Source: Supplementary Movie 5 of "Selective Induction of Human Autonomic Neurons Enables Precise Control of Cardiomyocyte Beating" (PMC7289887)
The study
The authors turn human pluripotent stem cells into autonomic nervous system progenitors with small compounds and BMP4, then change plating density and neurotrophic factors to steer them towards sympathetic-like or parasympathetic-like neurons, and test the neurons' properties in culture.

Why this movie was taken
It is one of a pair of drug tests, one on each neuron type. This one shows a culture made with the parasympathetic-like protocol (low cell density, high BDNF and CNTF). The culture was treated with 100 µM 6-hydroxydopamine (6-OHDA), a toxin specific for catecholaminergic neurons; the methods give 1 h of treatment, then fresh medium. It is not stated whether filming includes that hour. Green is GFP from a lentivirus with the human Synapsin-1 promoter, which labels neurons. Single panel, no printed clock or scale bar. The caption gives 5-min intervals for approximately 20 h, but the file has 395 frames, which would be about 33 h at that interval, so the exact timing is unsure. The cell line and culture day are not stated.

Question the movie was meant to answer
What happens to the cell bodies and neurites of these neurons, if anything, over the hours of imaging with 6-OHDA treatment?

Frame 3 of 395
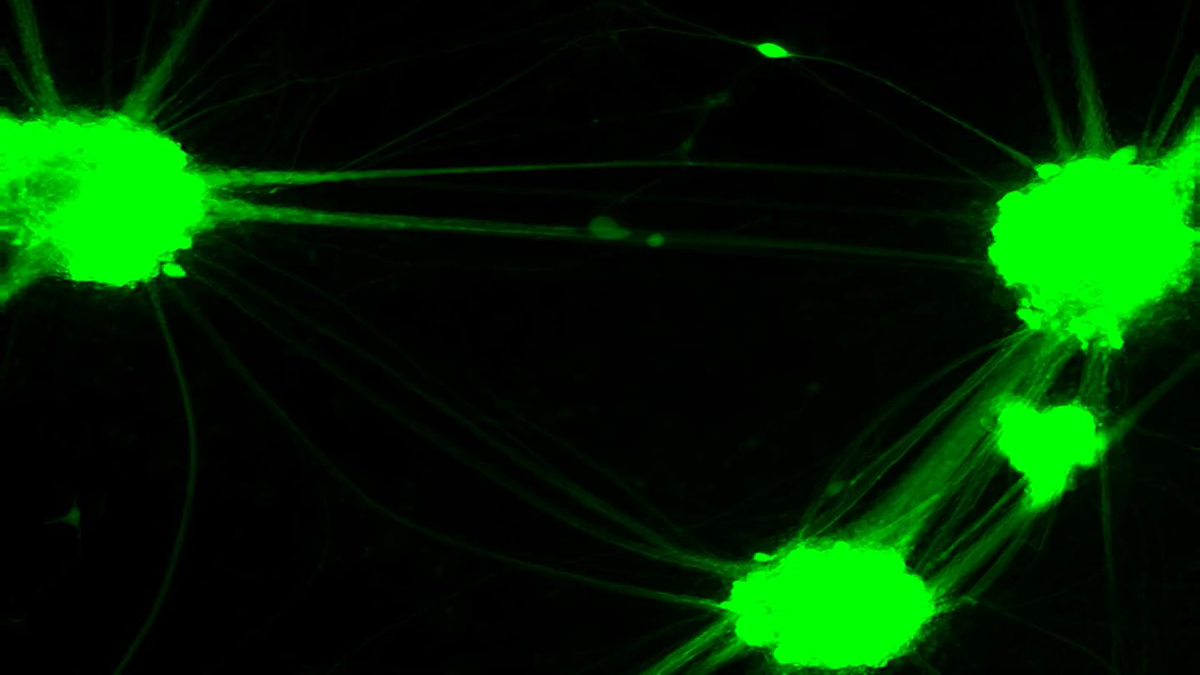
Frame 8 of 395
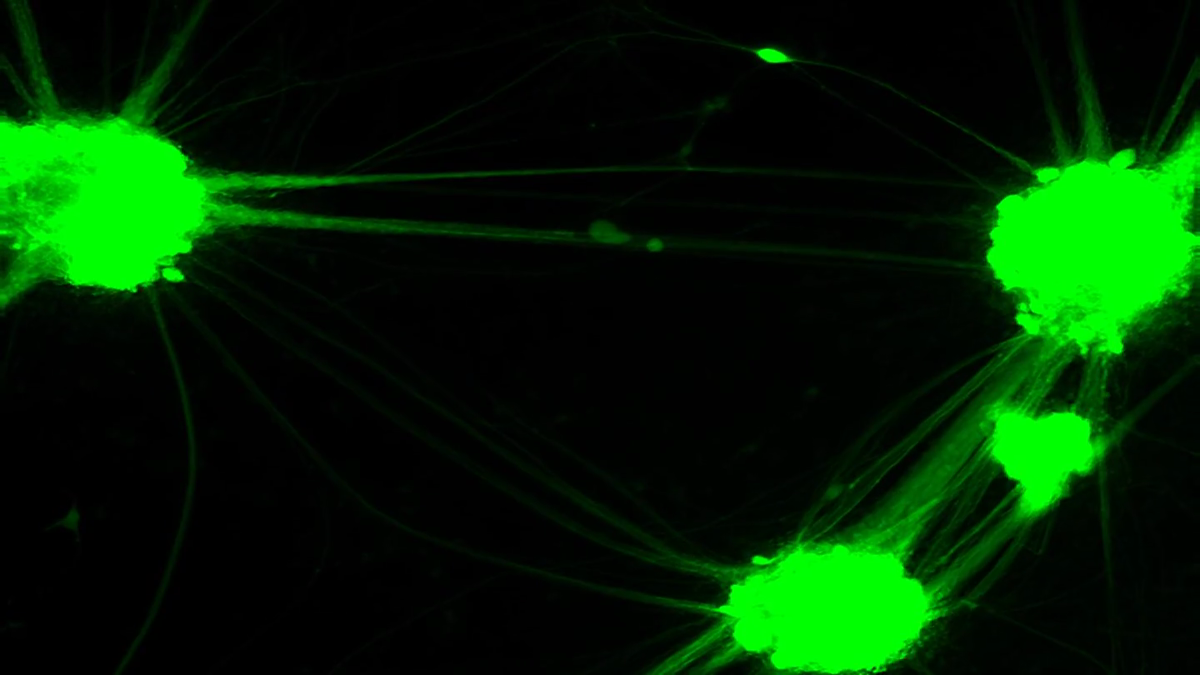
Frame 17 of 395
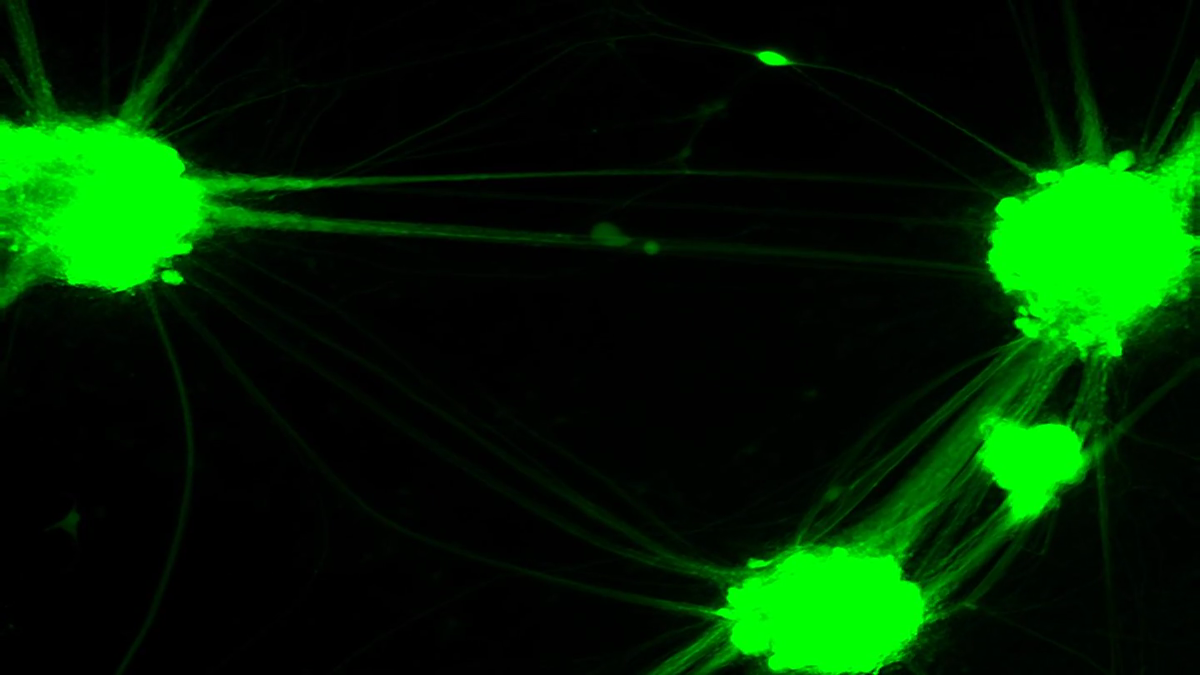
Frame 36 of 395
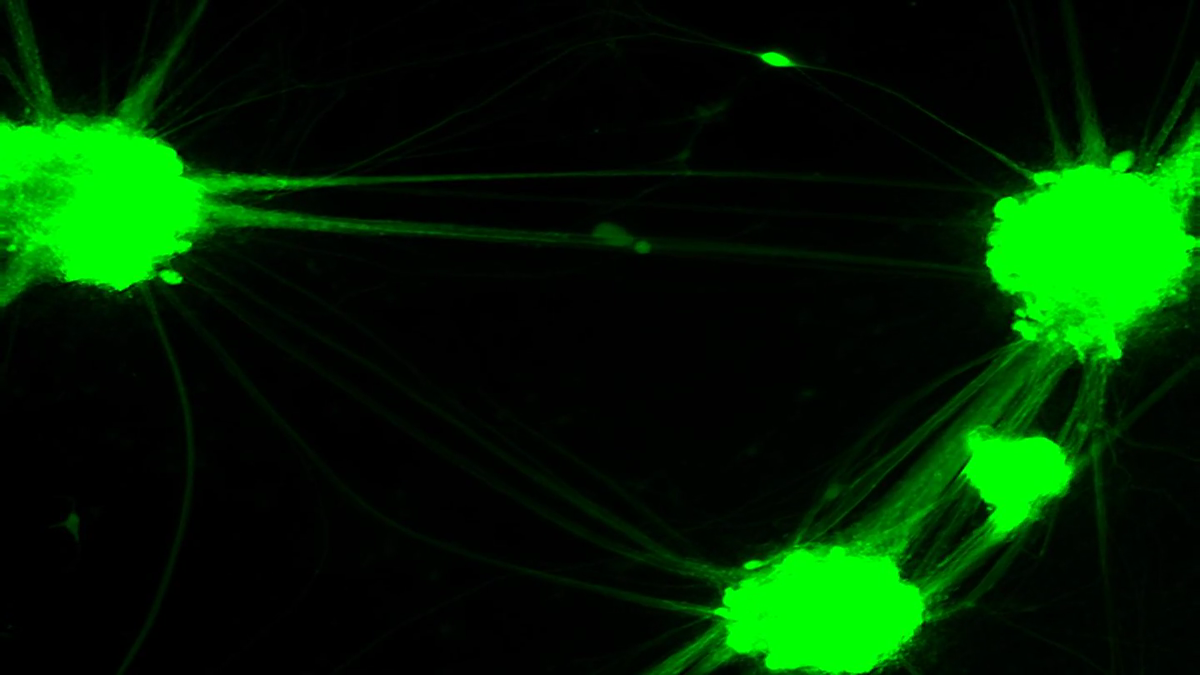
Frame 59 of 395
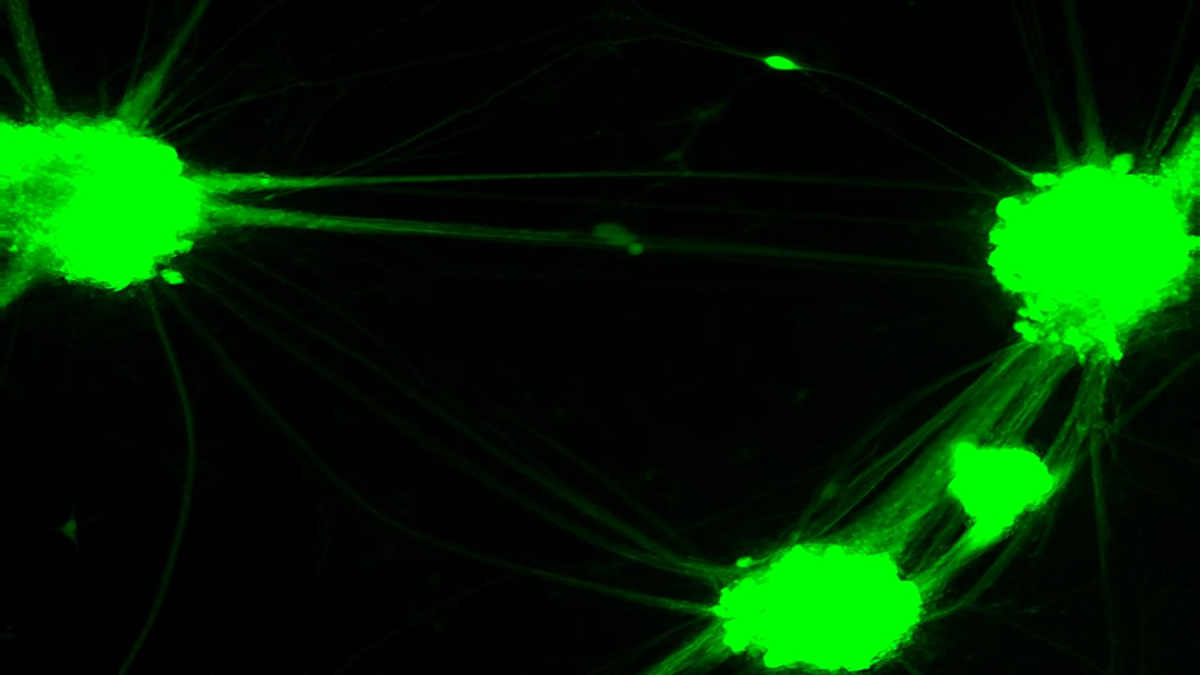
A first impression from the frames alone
A whole neuronal cluster is carried along its neurites and fuses with a neighbour during 6-OHDA treatment. Seen: the small cluster moves as one body by about its own diameter, slows, forms a thickening bridge and then a broad contact with the lower cluster, while the strands behind it lengthen without breaking. The two large clusters hardly move. Known: neurites and somata generate actomyosin tension, and clusters in confined hippocampal cultures can merge (PMC3222678, cited in the notes). Inference: net tension towards the better-anchored neighbour, or collective migration along the bundle, coarsens ganglion-like units. The neurons must keep enough energy and cytoskeletal function to do this under the drug, so it also serves as a functional readout of health. The background does not mention it.

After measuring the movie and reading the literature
Nerve-cell clump slides along fibres, joins neighbour
In one dish of drug-treated human parasympathetic-like neurons, one small clump of cells moved about its own width and joined a larger clump, while the visible fibre marks ahead of it stayed almost still and some just behind it followed slowly.

What cannot be settled should be said first. This is one event, with no untreated parasympathetic-like movie, no cut strands, no myosin block and no depth information. The cause of the movement and any role of 6-OHDA are untested.

Neurons in long culture gather into clumps joined by neurite cables, and clumps tend to become fewer and larger. This movie, made to show that parasympathetic-like neurons survive the toxin, catches one such step. After a focus settling in the first nine or so frames, one of four clusters travels about 110 px, slightly more than its own 84-94 px body, slowing from about 17 to 7 px/h. Saturated contact comes near frame 155, and the neck then widens from 6 to 72 px. The date of contact depends on the threshold. Because both bodies are saturated and the outline remains two-lobed, 'fusion' means a broad join seen from above. Every third frame is a repeat, so the record is 263 images, or 21.8 h.

The first reader proposed tension, with strands lengthening behind. The strands give a mixed answer. Ahead of the cluster, marks scarcely move: 0 of 157 tracks exceed half its speed, although the same tracker recovers artificial motion added to these frames (436 of 464 above half). So the visible front bundle is not being reeled in as a unit. The larger neighbour first shifts slightly away from the newcomer. Close behind, however, 17 of 81 tracks follow at more than a quarter of its speed, 10 of 24 on the right-hand strands, and patch tracking found 36-49% at two sites. Some local stretching of trailing strands is therefore likely. Marks may also lie on bystander fibres, so a few shortening strands hidden in the tapered front could still pull. Crawling along fibres and hidden pulling remain about equally likely; the exponential slowing also allows relaxation after the medium change.

Neither other movie opened shows a merger (0 of 2): clusters stay while neurites fragment in Movie 4, and gather and compact in the untreated, younger Movie 1.

The paper says only that these neurons 'remained unaffected'; Fig. 3 and the supplement text show no such event. The phenomenon is known: small aggregates are drawn to larger ones through axon bundles and fuse (PMC10999686), and hippocampal clusters merge (PMC3222678). What is left as new is one human autonomic example and the contrast between a moving cluster and still marks ahead. Bleach marks on single fibres and cutting the front strands would decide the mechanism.

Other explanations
1. Towing by the front bundle as a unit. For: taper towards the target, straight strands, precedent in PMC10999686; partial following close behind. Against: 0 of 157 lead tracks above half speed. Limit: bystander marks. ~0.15.
2. Towing by a few hidden strands in the taper. For: exponential slowing, taper. Against: nothing direct. ~0.4; not separable from crawling.
3. Passive relaxation after medium exchange. For: fastest at the start, tau 5.6 h. Against: other structures do not relax together; weak. ~0.15, overlapping with 2.
4. Overlap in projection without real joining. For: saturation, no z, two lobes at the end. Against: neck widens over ~12 h. ~0.15.
5. Drift or focus. For: real in the first ~9 frames. Against: fixed strands within ~1 px later. <0.01 for the main movement.
6. Effect of 6-OHDA. No evidence either way. ~0.05.

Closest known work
Nearest: PMC10999686 (opened; 2024). A smaller aggregate is pulled towards a larger one through a shared axon bundle, the larger stays, the two fuse, and axons behind are stretch-grown. Same: small goes to large, fibres on both sides, joining, some following behind. Differs: rat cells in micro-columns, days, bundle shortening shown; here human autonomic neurons on a dish, hours, marks ahead nearly still.
PMC3222678 (opened): rat hippocampal clusters merge over 24 h on confined patterns; tension model. Differs: CNS, confined, no fibre-against-cluster speeds in the passages read.
PMC4586040 (opened): chick sympathetic ganglion cells move as a loosely cohesive group on preganglionic axons under BDNF/TrkB; in vivo, no merger.
PMC6783273 (opened): migration-driven clustering of cortical neurons, PKC dependent.
PMC4448751 (opened): adhesion in enteric crest aggregates.
PMC5478281 (abstract only): axon tension and zippering.
Left as new: one human parasympathetic-like example and the speed comparison.

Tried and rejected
Faint lone cells as drift references: they move, so fixed strands were used. Automatic tracks of bundle cells merged and were dropped for the kymograph, where 1 bundle cell slides ~60 px; its neighbour moves ~20 px and then stays. First puncta run gave NaN speeds; repaired with injected control. My earlier wording that trailing fibres are 'mostly uncovered in place' was narrowed after a check. 33 h timing rejected (repeated frames). 'Readout of health' dropped: survival is already the paper's conclusion, and motion could be passive.

